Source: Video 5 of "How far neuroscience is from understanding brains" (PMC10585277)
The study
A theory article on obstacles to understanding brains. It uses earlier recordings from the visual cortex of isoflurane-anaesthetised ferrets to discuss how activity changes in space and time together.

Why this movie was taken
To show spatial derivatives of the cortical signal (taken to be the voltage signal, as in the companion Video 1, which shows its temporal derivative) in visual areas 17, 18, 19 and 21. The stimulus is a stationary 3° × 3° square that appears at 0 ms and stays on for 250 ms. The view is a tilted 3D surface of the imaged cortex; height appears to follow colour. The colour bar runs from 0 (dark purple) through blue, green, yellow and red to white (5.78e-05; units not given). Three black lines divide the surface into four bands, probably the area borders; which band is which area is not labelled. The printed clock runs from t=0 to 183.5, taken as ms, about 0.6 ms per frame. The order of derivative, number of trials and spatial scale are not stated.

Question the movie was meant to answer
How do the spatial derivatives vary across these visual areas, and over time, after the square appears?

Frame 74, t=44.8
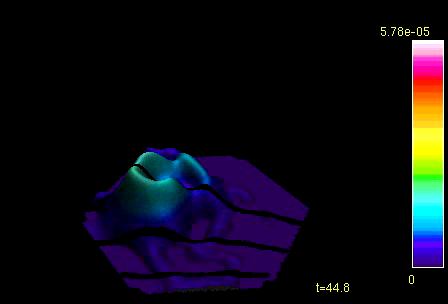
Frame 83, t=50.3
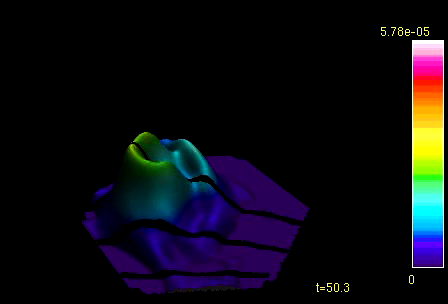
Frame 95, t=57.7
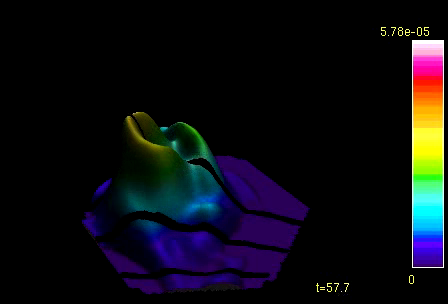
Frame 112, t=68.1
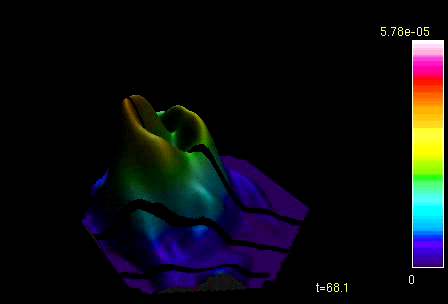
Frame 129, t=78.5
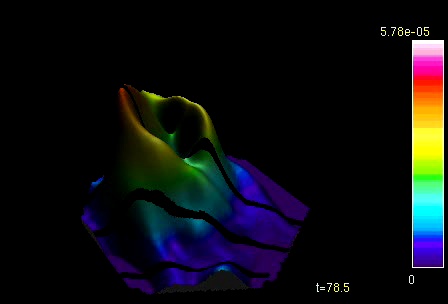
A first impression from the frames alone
Weak islets before the main response seem to mark where later recruitment appears. Seen: at about 26-36 ms, before the steep rise, tiny closed weak-gradient features appear in otherwise flat neighbouring and third bands, away from the growing patch. By about 42-45 ms a faint elongated feature also lies in the largest band beyond the oval. These places are close to where the short ridge grows (about 51 ms), the third-band focus appears (about 88 ms) and the response beyond the oval strengthens (about 73-88 ms). The notes do not describe the islets and treat the 88 ms focus as arising then. Inference: local neurons may receive weak early thalamic or feedforward input, or be in a more excitable ongoing state, and be recruited tens of ms later, so lateral spread would follow pre-primed sites. Alternatives: fixed vessel or illumination patterns, noise, temporal filtering carrying later signal backward, and compression. The match is judged in a tilted view whose height changes.

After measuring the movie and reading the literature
Early faint patches do not reliably predict spread
Four faint patches appear in one recording of ferret visual cortex about 25–35 ms after a square is shown, but only one of the four lies closer to a later peak than chance would easily give, so the recording does not show that they mark where activity will be recruited.

The test that would decide this, comparing islets with blank and repeated trials in raw voltage maps, cannot be run on these files. What can be tested in one movie does not establish the proposed link.

The islets themselves are real features of the picture, 4 of 4. A ring appears in the second band (area 18 by the order in Figure 9) at 24-25 ms and stays in place, while a same-band control stays flat. A weaker ring in the third band (area 19) is clear from about 29.5 ms, and two features appear in the largest band (area 17) at 30-35 ms. A ring is what a gradient map would make of a small bump, and the flat surroundings suggest thresholding; both are inferences.

Do they mark later recruitment? I undid the height displacement. At selected frames three islets lay 8-11 pixels from a later maximum, which looked suggestive. Allowing every frame and using random sites in the same band, only one of four was unusually close: the area-19 islet, 6.7 pixels from the later focus, matched by 5% of random sites. The others were matched by 24%, 55% and 62%; combined p was 0.20. Onset timing is mixed. With right-side controls, the area-18 and area-19 sites tended to be early for their distance (6-25% and 10-15% of controls as early), one area-17 site was average, and the other was late. A wider control set removed the area-19 lead. Two of four early in one test is a hint, not a rule.

Other measurements cut both ways. Patches exist at t=0, before evoked activity is expected, so a patch need not be evoked; yet those in bands 1 and 2 sit in cortex that responds early, as leftover smoothing or ongoing activity could produce. In Video 1, weak patches come and go before the stimulus. Its 0-20 ms maps do not resemble the 45 ms response; against the 30 ms map one early value was unusually negative (r -0.56 at 10 ms). That does not support positive priming, but it is not simply a null.

Smoothing backward in time is plausible because the group has used a 40 ms Gaussian on such data, but the area-18 islet levels off and dips rather than growing steadily.

The source passages and six figures examined do not mention the islets. The nearest paper opened, from the same group, reports evoked signals outside the mapped zone for a stationary square. What is left as new is the presence of four faint rings in one movie. Their cause, and any causal role, are untested.

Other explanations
(a) Pre-primed or early-input sites that seed later spread, about 12%. For: islet 2 lies 6.7 px from the third-band focus (5% of random sites as close), islets 1 and 2 tend to be early. Against: 1 of 4 in place, none after correction; the (265,216) islet is late; islet 2's lead vanishes with the wider control set; a gradient maximum is an edge, not a centre of activity.
(b) Later signal carried backward by symmetric smoothing, about 20%. For: the group has used Gaussian filters of sigma 40 ms or 20 frames; t=0 patches lie by the later response; early islet onset would follow. Against: islet 1 peaks near frame 49 and then falls slightly rather than growing into the response. The filter used for this movie is unstated.
(c) Fixed vessel or illumination pattern, under 5%: no islet signal in windows at frames 19-36 (that reference was the median of frames 11-36, and small offsets before frame 19 are codec changes). Frames 36-38 also look flat by eye. Pulse residue is not excluded.
(d) Compression, under 5% as whole cause: islet 2's onset is blurred by blocks, but rings persist across refreshes.

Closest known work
Nearest: PMC5360108 (opened in passages). Same group, ferret areas 17-21, stationary square for 250 ms; evoked temporal-derivative signals in zones not mapping the stimulus (significant over 40-200 ms for conditions starting in the centre of view), averages of 8-12 trials, filtered and thresholded. Left as new: only that four small gradient rings are visible at 24-35 ms in this movie; a link to later foci is not established.
PMC3691547 (opened in passages): moving bars, same preparation, thresholded movies, activity in advance of the mapped bars. Differs in stimulus and timing.
PMC2441438 (opened in passages): short stimuli, areas 17/18; the passages held nothing on islets.
PMC6510533 (abstract opening only): ongoing fluctuations and evoked variability in mouse.
PMC4521781 (abstract opening only): lateral spread in mouse V1.

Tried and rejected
The hand-picked-frame place test (7-10% for three islets) was replaced by an all-frame, same-band test, in which two of those three matches became ordinary (55%, 24%). Onset tests disagree for islet 2 between control sets; neither was chosen as decisive. First Video 1 correlation discarded because non-cortex pixels and border lines inflated r; the masked version detects a visible case, r 0.45-0.94 with the 30 ms map at 24-28 ms. Reverse check: at frames 147-154 the band-1 maximum and third-band focus lie 7-16 px from an islet while the maxima near (198,188) and (201,232) do not (22-42 px). Limits: one movie, four sites, 4-7 px lift error, part of band 3 hidden by the relief.

